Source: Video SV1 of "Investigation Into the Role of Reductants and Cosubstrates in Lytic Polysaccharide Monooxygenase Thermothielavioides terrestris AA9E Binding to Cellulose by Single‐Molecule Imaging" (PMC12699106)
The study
The authors image single molecules of TtAA9E, a copper-containing fungal enzyme that oxidatively cleaves cellulose, to test how reductants, oxygen/hydrogen peroxide and copper affect its binding to cellulose. This is a purified in vitro system with no cells.

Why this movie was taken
It is the condition without gallic or ascorbic acid, filmed before these were added in turn to the same field. Purified algal (Cladophora) cellulose fibrils, about 5-20 nm thick and of the order of 10 µm long, lie on a BSA-passivated, silanized coverslip. Only the enzyme is labelled (Cy5, shown in grey); bright spots report Cy5-enzyme at or near the glass surface. The buffer is glucose oxidase/catalase (oxygen-scavenging) with Trolox, pH 5. Single panel, TIRF microscopy, 1 frame per s, 1509 frames (about 25 min). No clock or scale bar; the matching figure panel is 31.8 µm wide, but whether the movie has the same crop is unsure.

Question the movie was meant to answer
Does the enzyme bind to cellulose fibrils without an added reductant, and how does any binding change over time?

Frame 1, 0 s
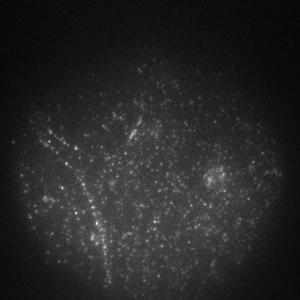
The system is TtAA9E, a fungal lytic polysaccharide monooxygenase, meeting crystalline algal cellulose. From other work, AA9 enzymes hold one copper ion in a histidine brace on a flat face that docks on cellulose. A reductant converts Cu(II) to Cu(I), which uses oxygen or hydrogen peroxide to oxidise and break a glycosidic bond, and reduction can also strengthen substrate binding. Here gallic and ascorbic acid are absent and oxygen is scavenged, so the movie probes binding with little expected catalysis. Trolox could still donate some electrons, so the copper is not certain to be all Cu(II).

Enzyme is already on what are probably fibrils at the first frame. Cy5 spots line up in a long, bent row, with a shorter row near its upper end and a brief, nearly continuous streak elsewhere. The cellulose is unlabelled, so these alignments are what reveal it. The beaded spacing suggests sparse occupancy, with brighter beads perhaps several enzymes within one diffraction-limited spot. Many other spots are scattered, and one hazy patch is crowded; these may be enzyme on glass, short fragments or aggregates. Binding therefore does not require added reductant, but one frame cannot show how long each molecule stays. Dim margins reflect uneven illumination, not necessarily absent enzyme.

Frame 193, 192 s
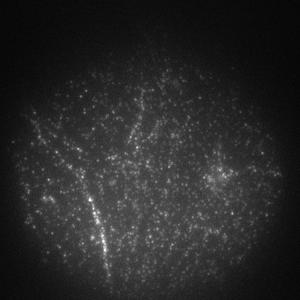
TtAA9E is loading onto the cellulose faster than it is lost, still with no added reductant. Signal on the long fibril above its surroundings rises by about two-fifths, and the gain moves down the fibril. The stretch just below the bend fills from separate spots within about 50-100 s and then levels off, whereas the part nearer the lower end stays beaded until about 100 s and nearly doubles by 192 s. Bleaching can only remove Cy5 signal, so this probably reflects net enzyme arrival. The upper limb fills by about 96 s, then thins back to beads, and its short neighbour also loses spots at first, so occupancy is uneven and reversible in places. The dense stretch may be a fibril bundle, or expose more of a favoured crystal face.

The population also seems to be exchanging: several bright spots beside the fibril disappear while others appear, although bleaching or blinking could cause some losses. Enzyme now extends the long fibril's visible upper end. It also marks a longer line through the short streak seen at 0 s, so that streak was part of a longer fibril. Scattered spots become about a fifth more numerous, so some arrival is not confined to visible fibrils.

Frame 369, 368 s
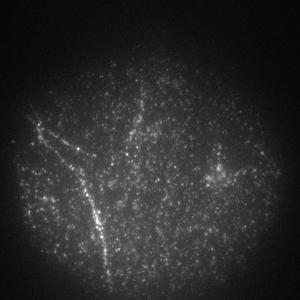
TtAA9E keeps loading onto the less occupied stretches of cellulose, and net gain on the long fibril is nearly finished. The long fibril's upper limb, which had thinned to beads, regains a nearly continuous row of enzyme. Its shorter neighbour fills from a few spots into a clear line, mostly by about 251 s, and both lines persist. The central fibril gains about a third. Refilling of the upper limb along the same path suggests its earlier thinning was enzyme loss or bleaching, not cutting of the cellulose.

The dense stretch also gains, by about a fifth: its part just below the bend roughly doubles after about 300 s, while the section nearer the lower end loses some enzyme. The brightest beads along it keep changing within tens of seconds, but one site near the bend stays occupied throughout. Turnover and long occupancy therefore coexist, though one bright site could hold a single enzyme, several, or rapid replacements.

Gain is selective: the crowded patch brightens only slightly and scattered spots barely increase. Fibrils therefore probably take up or retain enzyme better than the surrounding surface, still without added reductant.

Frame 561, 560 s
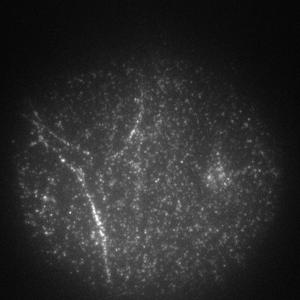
TtAA9E occupancy on the long fibril and its neighbour is now near a steady state, with local redistribution rather than the net loading seen early on. The same fibrils stay marked, but enzyme positions along them keep changing. The short neighbour loses its brightest beads by 400 s yet stays traceable and recovers around 470 s; the long fibril's upper limb is fullest around 432 s, then patchier. The dense stretch thins near 500 s and becomes more continuous from 528 s. The section toward the lower end fills only briefly, around 432 s, and has lost that gain by 560 s. Arrival therefore probably offsets departure and bleaching for the fibril as a whole.

One site on the upper limb stays bright from about 425 s to the end of the interval, with a single brief dip near 475 s. It could hold a long-resident molecule that blinked, a small cluster, or a molecule that left and was replaced within seconds.

Enzyme also concentrates in a short stretch of the central fibril. A faint row beyond it emerges from about 550 s and may be its continuation. Scattered spots become only slightly more numerous. No fibril visibly breaks, although nanoscale cleavage would be invisible here.

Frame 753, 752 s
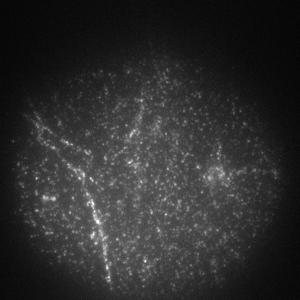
TtAA9E stays near steady state on the cellulose, with molecules turning over at sites that are used repeatedly. The persistent bright site on the long fibril's upper limb loses most of its signal abruptly at about 567 s, within a few seconds, as expected when one bound enzyme or compact cluster leaves or bleaches. A weaker bead returns there at about 650-670 s, which favours successive binding at a preferred site, although blinking remains possible. The upper limb is most continuous around 656-688 s, and its short neighbour keeps its line while its beads change.

The dense stretch becomes more beaded by 752 s, with enzyme lost from its lower part and gained farther down toward the fibril's end. The central fibril's bright segment loses about a quarter of its signal, so departure plus bleaching probably outpaces arrival there. The faint row beyond that segment is clearest at 600-650 s and recurs along one path through about 720 s, so it is probably the fibril's continuation. A second faint line beside the central fibril begins to show from about 656 s.

Enzyme also marks rows leading out of the crowded patch, upward and sideways, suggesting a clump of cellulose with projecting fibrils rather than only enzyme on glass. Scattered spots rise by almost a tenth. No fibril visibly breaks.

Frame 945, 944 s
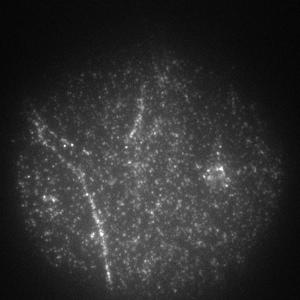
TtAA9E is still turning over on the cellulose, but its distribution is shifting between fibrils. The dense stretch regains a nearly continuous row by 784-848 s; its later thinning toward 944 s is offset by enzyme gained nearer the fibril's lower end, so the long fibril shows no net loss. Its upper limb thins until about 864 s and then refills. The central fibril gains most: its depleted segment refills into a clear line by 912-944 s, showing that enzyme can still load onto the same cellulose after about 15 min without added reductant. Beside it, enzyme picks out a second faint line, clearest around 768 s, which is probably another fibril.

The short neighbour carries an almost unbroken row at 816 s, but by 912 s a gap separates its far end. That end stays in place, so patchy enzyme loss is likelier than cutting, although unlabelled cellulose in the gap cannot be checked.

A few unusually bright, compact spots also arrive. One beyond the neighbour appears at 765 s, brightens in a step at 780 s, dims in steps and is gone by 801 s, so at least two labels shared that site for part of about 35 s. Two others settle along the neighbour's line by about 920 s and hold there at 944 s; these may be small enzyme clusters. The crowded patch gains bright beads as its sideways row fades, again suggesting local exchange rather than uniform loading.

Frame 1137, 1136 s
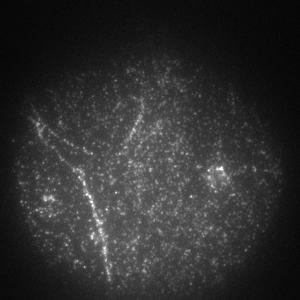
TtAA9E keeps exchanging on the same cellulose almost 19 min in, still without added reductant. The long fibril holds its level: its dense stretch carries a nearly continuous row of enzyme through 1136 s, while beads along it keep changing. The central fibril stays at about twice its starting signal throughout, having loaded more slowly than the long fibril before levelling off. The second faint line beside it shows again, clearly from about 1072 s, so it is probably a sparsely occupied fibril.

The short neighbour thins to its lowest level of the interval around 1060-1100 s. By 1136 s a beaded row reaches across its gap to the far end, strengthening the view that enzyme was missing there rather than cellulose cut. Its two compact bright spots hold position and then go separately. One halves at about 1071 s and disappears at about 1083 s; the other fades by about 1095 s to the level of the surrounding row. Each site stayed bright for roughly 150-180 s. The two-step loss points to at least two labels in the first spot, so these could be small clusters, and bleaching or departure could cause either step.

Scattered spots, which had been rising in number since the start, now level off at about one and a half times their initial count. No lasting fibril break is visible.

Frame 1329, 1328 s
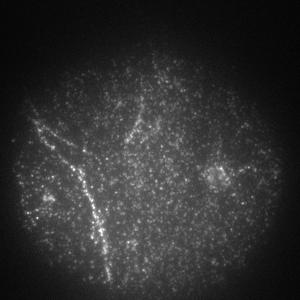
TtAA9E stays near steady state on the cellulose past 22 min, with no lasting loss on the main fibrils. The dense stretch keeps a nearly continuous row while its beads change, dipping slightly around 1200-1230 s, and the upper limb refills from about 1168 s to become fuller by 1328 s. A small group of enzymes beside the dense stretch's lower part recurs throughout, probably marking a side fibril or frayed strand of a bundle.

The short neighbour reaches its far end again around 1264 s, but by 1328 s fills mainly near its origin, with a gap before an outlying bead that brightened in one step at 1290 s. The central fibril dips by only about a tenth near 1200 s and has recovered by about 1240 s. These losses and recoveries still favour exchange over cutting.

Bright, compact spots differ in how long they stay. Beside the dense stretch one arrives within 3 s at 1257 s, is brightest for about 12 s, then drops by roughly a third and is still present at 1284 s. Many other bright signals last only a few seconds. This contrasts with the earlier stays of two to three minutes and suggests varied residence times, although bleaching or blinking could shorten them. A compact cluster away from the fibrils instead persists, perhaps an aggregate or cellulose fragment. The crowded patch loses its brightest beads by 1328 s as its sideways row becomes clearer, again suggesting local exchange.

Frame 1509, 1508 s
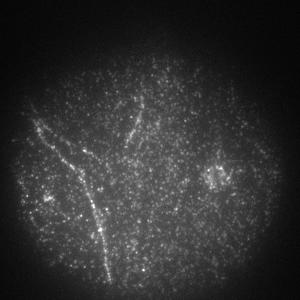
TtAA9E ends the 25 min still bound to and exchanging on the same cellulose. Occupancy peaks where the long fibril's upper limb meets its dense stretch, at about 1370-1460 s, then falls by 1478 s. The dense stretch as a whole stays at its earlier level, within its usual fluctuation. One bright site in its lower part recurs, so enzyme probably stays there or keeps rebinding.

The short neighbour's outlying bead remains at its place throughout and brightens in a step at about 1383 s, as if a second label joined it. Enzyme repeatedly marks a row beyond it, and at about 1380-1420 s single beads continue this row in an arc toward the central fibril. That bead therefore probably sits along a longer fibril rather than beyond its end. By 1508 s the part near the neighbour's origin is patchy, while the bead and outer row remain. The crowded patch's sideways row fades again.

Overall, binding needs no added reductant: early net loading of the long fibril and slower loading of the central fibril give way to exchange, with no lasting visible break. Enzyme signal also builds up off the fibrils, by about 30% over the movie, so surface accumulation is part of this baseline. Trace reduction by Trolox and nanoscale cleavage remain possible, so this is the reference for adding gallic and ascorbic acid.

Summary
TtAA9E is a copper enzyme whose relatives dock on crystalline cellulose through a flat active face [PMC5798298]. Reduction to Cu(I) primes it for oxidative cleavage, but here no gallic or ascorbic acid was present and oxygen was scavenged. Enzyme already sat in beaded rows on fibrils at 0 s. Net loading followed: the long fibril's signal above its surroundings rose by about 60% by 340-370 s, first just below the bend (within 100 s), then nearer the lower end (by 192 s), and the short neighbour formed a clear line by about 251 s. From roughly 400 s the long fibril and the neighbour fluctuated around a near-steady level. The central fibril loaded more slowly, reaching about twice its starting signal by 950-1100 s. Enzyme beads changed along persistent paths, and depleted stretches refilled, including the neighbour's gap at 1136 s. Arrival therefore probably balanced departure plus bleaching. Off the fibrils, spots became about one and a half times as numerous by about 1020 s and then levelled off, so enzyme also accumulated on glass or short cellulose. No fibril showed a lasting break, although nanoscale cleavage would be invisible.

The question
Yes: TtAA9E binds cellulose without added reductant. Enzyme rows at 0 s, fuller by 368 s and still on the same paths at 752, 1136 and 1508 s, show this clearly. The cellulose is unlabelled, but the study's ascorbic acid movie of the same field shows the same long fibril, neighbour, central fibril, second faint line and crowded patch far more continuously, which confirms that the rows are cellulose. Binding rises early on the long fibril and over many minutes on the central one, then stays near steady state while positions change. Slow loading fits bulk work on a related enzyme, in which the oxidised form took about 40 min to reach binding equilibrium on amorphous cellulose and the reduced form under 5 min [PMC5798298].

The answer is partial on mechanism. Along the fibrils, short-term signal fluctuations fade over about 25-30 s, but this mixes departure, bleaching, blinking and several molecules per spot, so it is not a release rate. Trolox might reduce some copper, so strictly Cu(II) binding is unproven. The fuller rows in the ascorbic acid movie would fit stronger binding after reduction, but more exposure time and possibly different imaging settings prevent a direct comparison.

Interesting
1. Enzyme is densest on one stretch of the long fibril, while its upper limb and neighbour are patchier. The ascorbic acid movie shows the long fibril as thick and branched, and the neighbour and central fibril as one continuous arc, only partly decorated here. The dense stretch could be a bundle or expose more of a favoured crystal face. The unevenness is clear; the cause is uncertain. Correlative AFM on the same fibrils would test it.

2. Some sites seem to be reused or held long. The pattern of bright sites along the long fibril stays partly the same over 5 min (correlation about 0.5) although individual beads change in tens of seconds. An upper-limb site lost its signal abruptly at about 567 s and regained a bead by 656 s; two compact spots on the neighbour stayed bright for roughly 150-180 s, and one went in two steps. This could mean favoured defects, mixed residence times or small clusters. Confidence is moderate for preferred sites and low for the cause. Bleaching-step counts and varied laser power would help.

3. The crowded patch has projecting rows and, late in the movie, enzyme mainly around its rim. In the ascorbic acid movie it is a ring with strands projecting outward, so it is very probably a cellulose tangle rather than enzyme on glass. Its dimmer centre could hold less cellulose, be less accessible or rise out of the evanescent field. A cellulose stain, AFM and varied TIRF depth would distinguish these.

